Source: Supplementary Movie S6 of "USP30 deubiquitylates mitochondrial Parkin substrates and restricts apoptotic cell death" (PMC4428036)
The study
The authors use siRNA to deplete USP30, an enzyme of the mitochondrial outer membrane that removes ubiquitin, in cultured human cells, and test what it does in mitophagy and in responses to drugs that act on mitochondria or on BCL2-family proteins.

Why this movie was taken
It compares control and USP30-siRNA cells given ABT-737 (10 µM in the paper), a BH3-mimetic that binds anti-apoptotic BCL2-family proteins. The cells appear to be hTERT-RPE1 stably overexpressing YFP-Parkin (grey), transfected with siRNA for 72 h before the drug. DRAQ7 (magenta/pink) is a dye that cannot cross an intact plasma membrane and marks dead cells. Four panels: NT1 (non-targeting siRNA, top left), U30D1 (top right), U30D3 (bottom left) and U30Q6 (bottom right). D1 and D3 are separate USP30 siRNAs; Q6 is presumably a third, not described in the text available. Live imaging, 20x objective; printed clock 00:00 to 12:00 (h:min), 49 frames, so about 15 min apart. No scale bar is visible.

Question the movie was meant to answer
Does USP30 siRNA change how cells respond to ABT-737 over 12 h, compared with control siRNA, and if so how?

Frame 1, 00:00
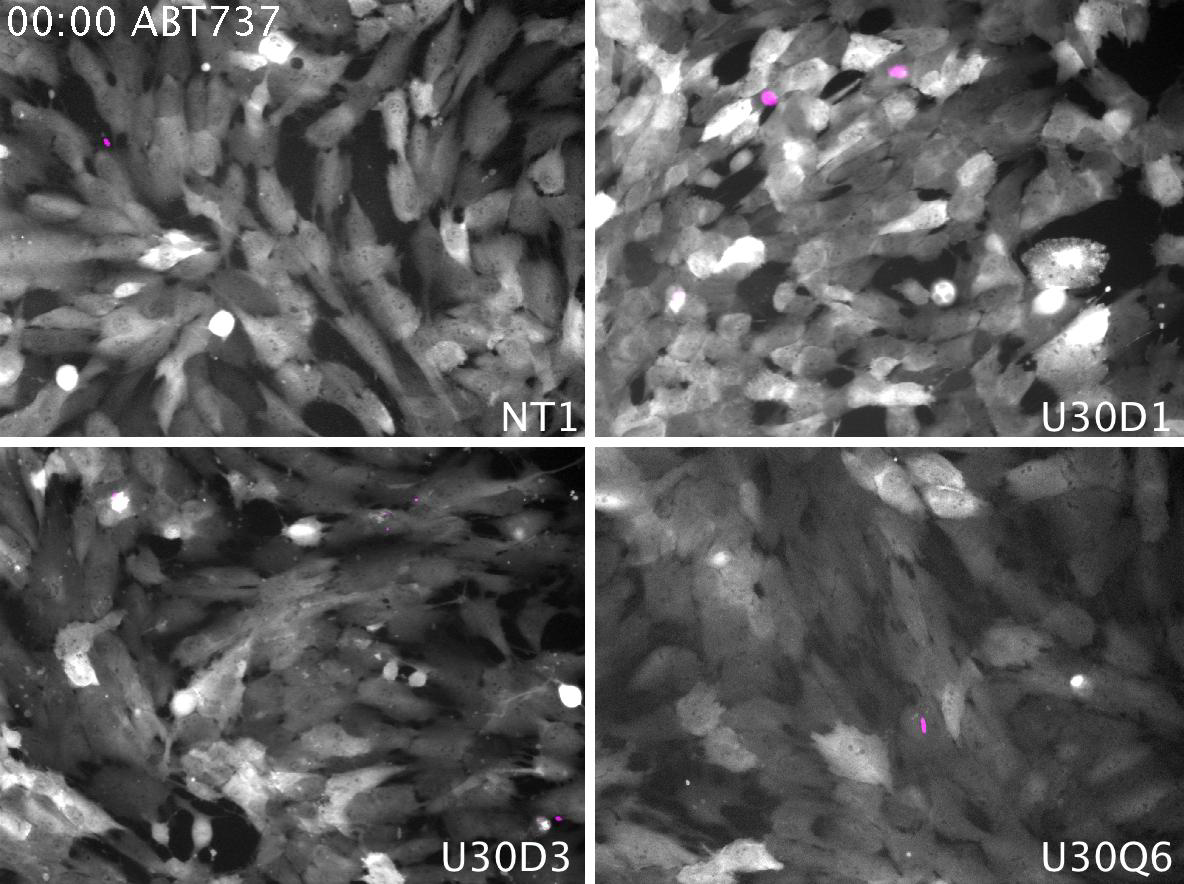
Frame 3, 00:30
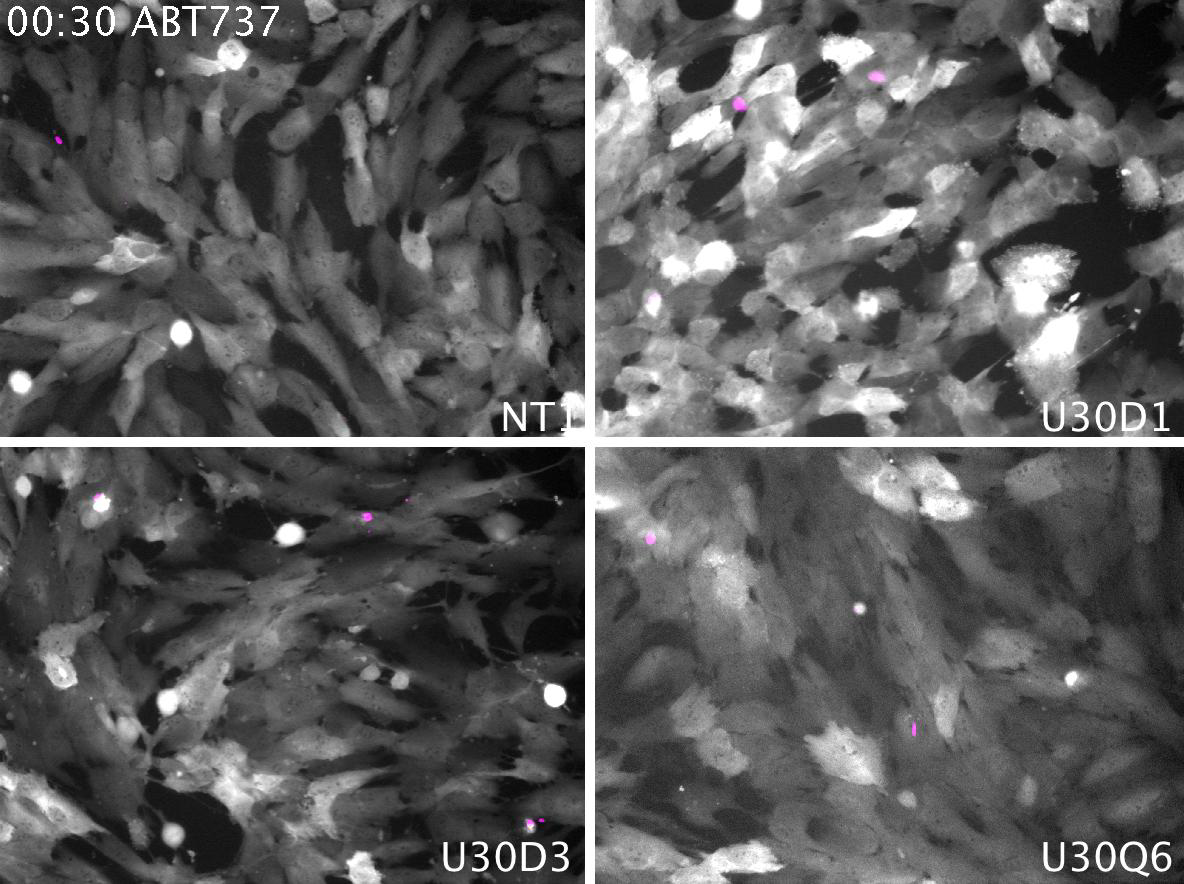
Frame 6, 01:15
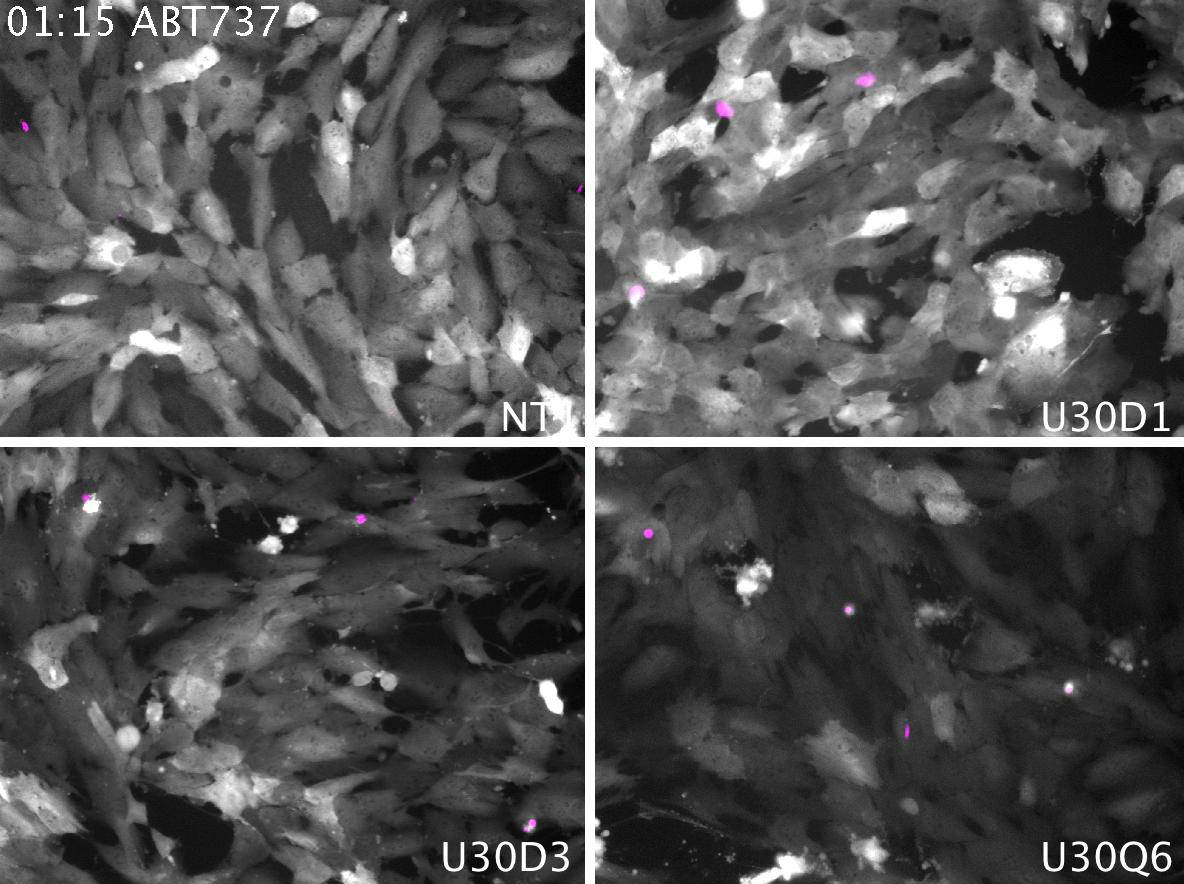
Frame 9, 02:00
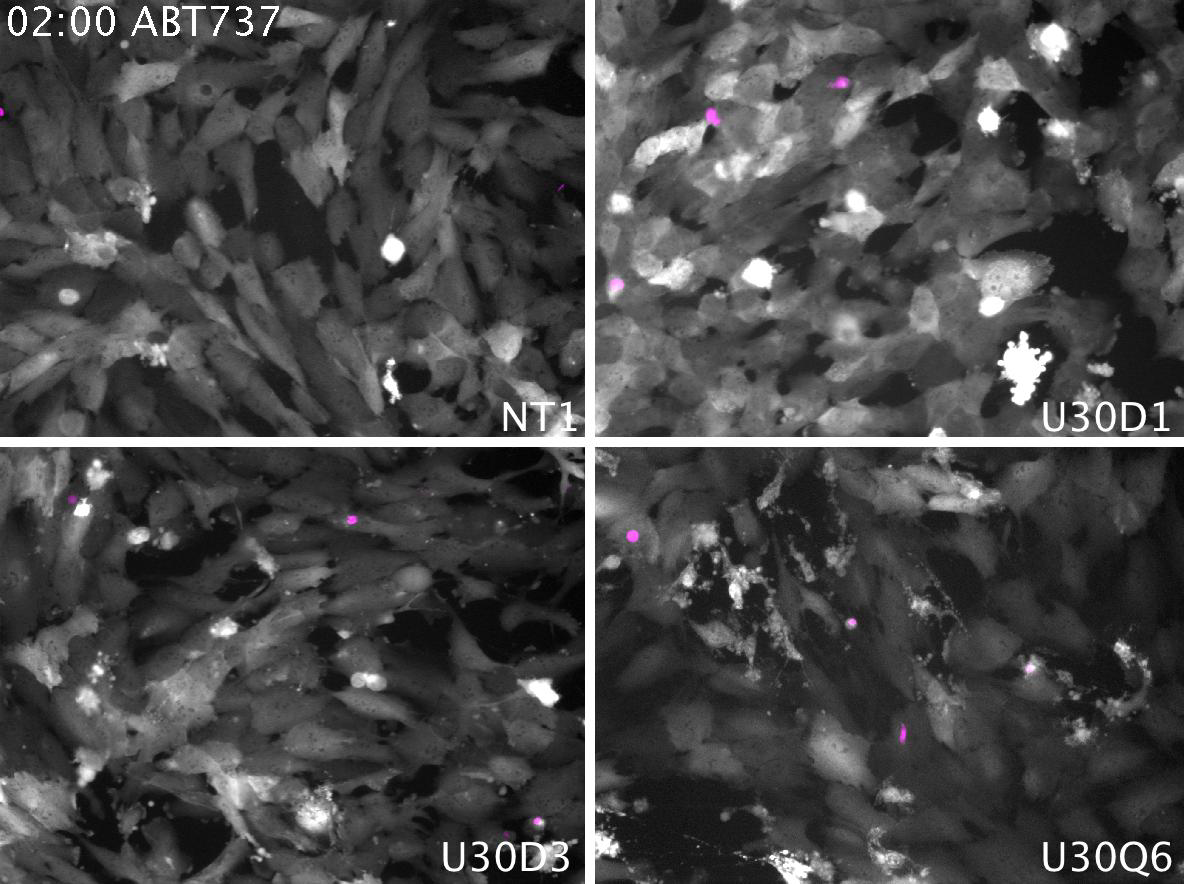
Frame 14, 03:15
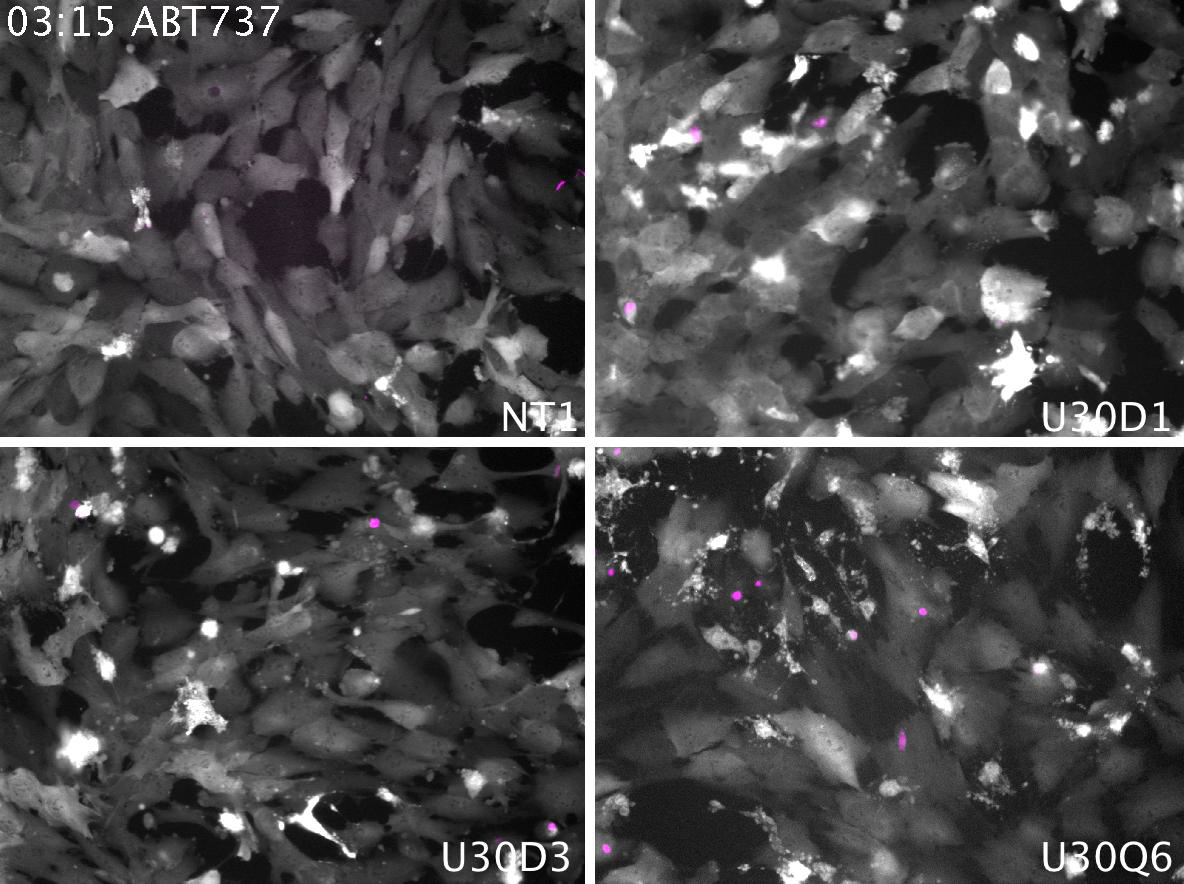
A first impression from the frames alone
U30Q6 cells die earlier than cells given the other USP30 siRNAs, suggesting an extra effect of this siRNA. Frames: U30Q6 starts with fewer, broader cells, several collapse by 01:15, and death covers much of the field by 02:00, when U30D1 and U30D3 are only beginning. Three siRNAs against one target should agree unless knockdown strength, density or off-target effects differ. Established: MCL-1 loss strongly sensitises cells to ABT-737, and seed-based off-target silencing of MCL-1 is a known confounder in ABT-737 siRNA work. Inference: part of the Q6 effect may be off-target or due to pre-existing stress, leaving D1 and D3 as the better evidence for USP30.

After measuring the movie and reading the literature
One USP30 siRNA kills sooner, MCL1 not lost
In one field of one movie, cells given one of three siRNAs against USP30 start dying about half an hour to an hour before the others, but the paper's single blot shows no loss of the survival protein MCL1 with that siRNA; the one that looks low in MCL1 is a different siRNA.

ABT-737 blocks BCL2-family survival proteins but not MCL1, so an siRNA that lowers MCL1 by accident would speed killing whatever its target. The first reader saw Q6 cells die first and suspected this.

What could not be tested comes first. Q6 appears in one field of one movie and in none of the five others opened. No rescue or seed control for this assay was found. The cause of the lead is therefore open.

What is seen: Q6 begins to collapse at 1:15. By one rule, onset is 1:30 for Q6, 2:00 for D1, 2:30 for D3 and 4:30 for control. Q6 is first at 5 of 5 fragment thresholds and 4 of 4 dead-dye thresholds. A contrast drop at frame 6 exaggerates the look, but does not create it. The first deaths are scattered, and fragments cover under 5% of the field at 2:00.

The MCL1 explanation fails the available check. In Fig S4E, MCL1 with Q6 is about control level, in one blot. The oligo with low MCL1 is D3: below D1 in 9 of 9 lane pairs across three cell lines, though hardly lowered in Fig 4D. So the movie does not justify preferring D1 and D3 to Q6; on MCL1, D3 is the one needing a control. D3 also kills more than D1 in U2-OS and MCF7 at 6 h. That D3's effect is off-target is only a possibility: D3 also depletes USP30 mRNA slightly more. Deubiquitylase siRNAs lowering MCL1 through their seed are known for UCHL3.

Is the Q6 lead special at all? In Movie S5, D1 and D3 both start by 1:30, matching Q6 by the clock. But that control also starts earlier. Scaled to control, S5 equals Q6 at one of three usable thresholds and falls short at two, and D3's dye half-time there is later than Q6's. I therefore rate ordinary variation at 55%, and some other Q6-specific effect at 22%; a stronger BAX band in one blot is the only molecular lead. The 12-hour death (about 85%, 86%, 78%) shows no excess for Q6, with a caveat that control death was higher beside Q6.

Overall: the timing is partly confirmed, its interpretation unsupported, and the central check is already in the paper. Deciding tests: replicate onset curves at matched density, seed-matched controls for Q6 and D3, and ABT-737 in USP30-knockout cells with each oligo and with rescue.

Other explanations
1. Off-target MCL1 loss by Q6 (first reader), about 4%. Against: MCL1 with Q6 is about control level in 1 of 1 blots (Fig S4E), taken from an unstated, possibly different experiment. For: none found.
2. Another Q6-specific or off-target effect, about 22% (raised). For: Q6 leads by every measure in S6 and beats S5 at 2 of 3 scaled thresholds; BAX band stronger with Q6 in 1 of 1 blots, and BAX knockdown partly suppresses the killing (Fig 4E). Cleaved PARP at 4 h with Q6 is above D1 (Fig S4C). Against: cleaved PARP with Q6 is similar to D3; no extra death at 12 h; single unquantified blots.
3. Stronger USP30 knockdown by Q6, about 5%. Against: residual band no lower than D1 or D3. Not quantified.
4. Pre-drug stress in Q6, about 4%. Against: only 1-3 DRAQ7 spots and least fragment area before 1:15. Basal stress was not measured. Density differs and is counted under the best explanation.
5. Display or focus artefact as sole cause, about 3%. Against: normalised frames and DRAQ7 agree.
6. Unexplained, about 7%.

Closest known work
PMC4428036 (source, opened): same oligos, same movie, endpoint and MCL1 blot. Left as new: only the onset gap between Q6 and D1/D3, in one field.
PMC12719073 (passages opened), nearest outside paper: siRNAs to the deubiquitylase UCHL3 lower MCL1 through their seed, independently of UCHL3, and synergise with BCL-XL inhibition. Same kind of confounder; different gene and cells; not shown for any USP30 oligo.
PMC6030704 (passages opened): D1 and D3, with knockout and rescue for mitophagy/pexophagy; no Q6, no ABT-737 or MCL1 match.
PMC8645336 (passages opened): USP30 inhibitor; no MCL1 or BH3-mimetic test in the matched passages.
PMC2996961 (abstract only): seed effects in a TRAIL-death siRNA screen.
From memory, not found in a check, not opened: Lin et al., seed off-targets to Mcl-1 with ABT-737; a lead only.

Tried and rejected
Raw brightness and saturation (display gain varies). Frame correlation: drops in Q6 at frame 6 (0.986 to 0.631) but also in NT1 early through drift. Whole-panel sharpness: confounded by focus. S5 rises of 2.5-3 points: control onset jumps to 10 h, leads meaningless. S5 Epox and D3 read 0.0 at 2:30: treated as a failed frame. S7 and S8 are phase contrast in other cell types and S4 is ABT-263, S3 CCCP: viewed, not used to time Q6. No densitometry; bands judged by eye. No initial cell counts.
Withdrawn from my first draft: 'D3 is slowest of the three' (true for onset, not reliably for DRAQ7) and 'the S5 shift is as big as the Q6 lead' without scaling to control.

